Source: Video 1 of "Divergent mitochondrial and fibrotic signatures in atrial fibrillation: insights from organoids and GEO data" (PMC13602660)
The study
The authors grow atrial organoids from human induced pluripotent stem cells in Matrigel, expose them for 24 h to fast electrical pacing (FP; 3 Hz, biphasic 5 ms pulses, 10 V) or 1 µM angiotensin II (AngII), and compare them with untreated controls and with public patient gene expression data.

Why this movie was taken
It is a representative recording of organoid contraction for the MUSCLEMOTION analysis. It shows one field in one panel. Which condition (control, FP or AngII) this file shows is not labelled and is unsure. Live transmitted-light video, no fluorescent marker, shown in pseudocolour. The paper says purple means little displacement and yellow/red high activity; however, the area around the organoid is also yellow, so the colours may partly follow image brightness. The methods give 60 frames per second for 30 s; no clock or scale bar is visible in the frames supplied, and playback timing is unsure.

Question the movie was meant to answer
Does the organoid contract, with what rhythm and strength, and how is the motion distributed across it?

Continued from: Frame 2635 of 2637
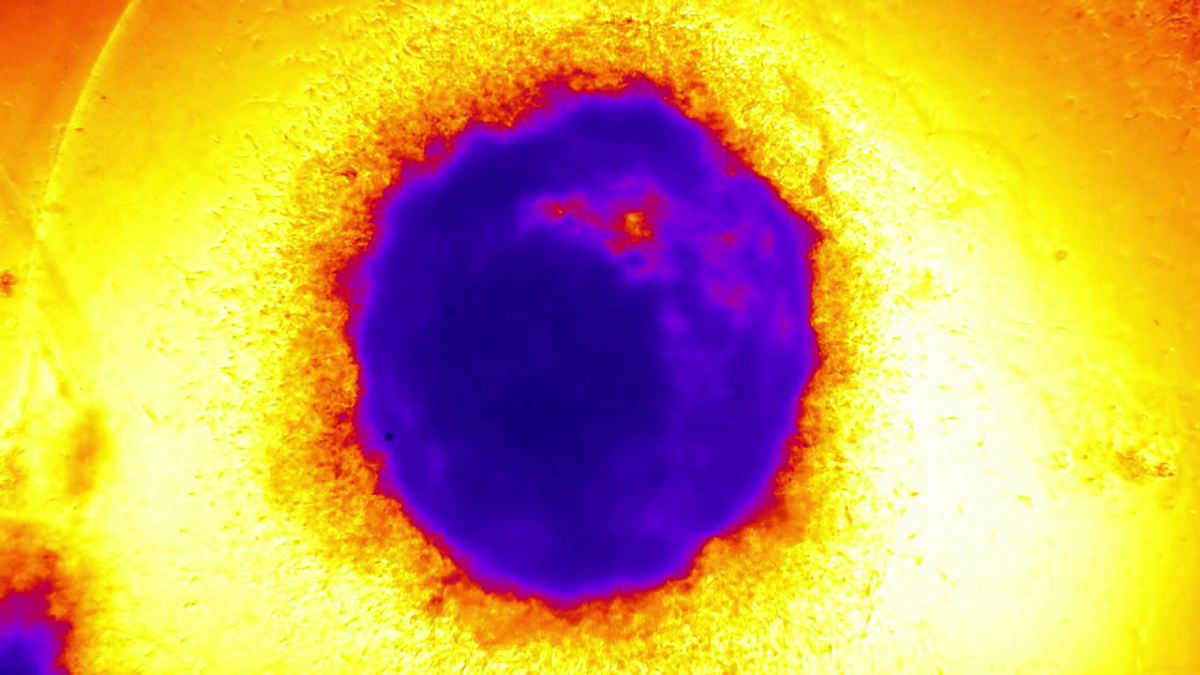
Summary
The organoid beats throughout, but as several separate patches of muscle rather than as one. Each patch shortens and recoils over about 45 frames (0.75 s if 60 frames per second applies), moving its wall by roughly 0.5 to 1.5% of the organoid's diameter. The flank on the translucent side contracts 15 times, about every 180 frames (3 s), and is fairly regular. The base, at the opposite pole from the translucent patch, contracts 10 times at intervals of 160 to 380 frames. The near shoulder (above the flank) beats 9 times and the roof (over the patch) 8 times. The far shoulder, the dense wall beyond the patch's narrow end, is the most irregular: intervals near 230 frames, then a run of five beats 85 to 110 frames apart (706 to 1086), then single beats near 1916 and 2411 after long silences. When it shortens, the flank and most of the border bulge outward, because tissue keeps its volume. A small patch at the base corner slows from about 55 to more than 100 frames between beats. A second dense body at the edge beats steadily every 160 frames or so. Action potentials, calcium and cross-bridges presumably drive all this, but only motion is visible.

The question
The movie answers the question. The organoid contracts; the strength is low, the rhythm differs between zones, and motion is split into patches that fire at different times with no synchronous whole-organ beat. The beats are local, reverse, recur at the same sites and differ between neighbouring zones, which excludes drift or focus change as the main cause. Compare frames 146 and 191 (base), 541 and 566 (flank), 286 and 476 (far shoulder) and 1690 and 1441 (roof). Seconds are uncertain, because 2,637 frames exceed 30 s at 60 per second. The colours follow transmitted light, so they do not map motion. The paper describes control contraction as coordinated and rhythmic, fast-paced organoids as fragmented, and AngII organoids as irregular and spatially restricted. This organoid resembles the latter two more than the control, but it is unlabelled. The two companion clips are steadier but also contain more than one beat rate, so they do not settle which is the control.

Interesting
Contraction is multifocal. The zones could be uncoupled by lost or immature gap junctions or by non-muscle tissue, with each keeping its own pacemaker. In iPSC-derived atrial tissue, combined knock-down of GJA5 (connexin 40) and ATP1A1 (sodium pump) made beating irregular and slowed conduction (PMC13002374). Confidence in asynchrony is high, in its cause low. Voltage mapping, connexin 40 and 43 staining, and pacing from one zone would test it.

The flank, near shoulder and roof may form a weakly linked chain. All nine near-shoulder beats follow a flank beat by 5 to 55 frames, but six of the 15 flank beats get no response. That suits slow conduction with intermittent block, or stretch-triggered excitation. Confidence is moderate for the link, low for its nature. Voltage mapping with and without blebbistatin would separate electrical spread from pulling.

The far shoulder runs fast, slows and falls silent, while the base corner gradually winds down. Triggered activity from calcium overload, overdrive suppression or exit block could explain the first; fading automaticity, cooling or light exposure the second. Confidence in the timing is high, in the mechanisms low. Calcium imaging with ryanodine-receptor, sodium-calcium exchanger and If blockers would help.

The translucent patch keeps its place throughout and may be a cavity or thinner tissue; endothelium-lined chambers occur in other cardiac organoids (PMC9715615). Sectioning with troponin T and endothelial staining would tell. The granular fringe moves with the contracting wall, so it is attached and probably loads the muscle; whether it is stromal outgrowth or shed cells is unknown.

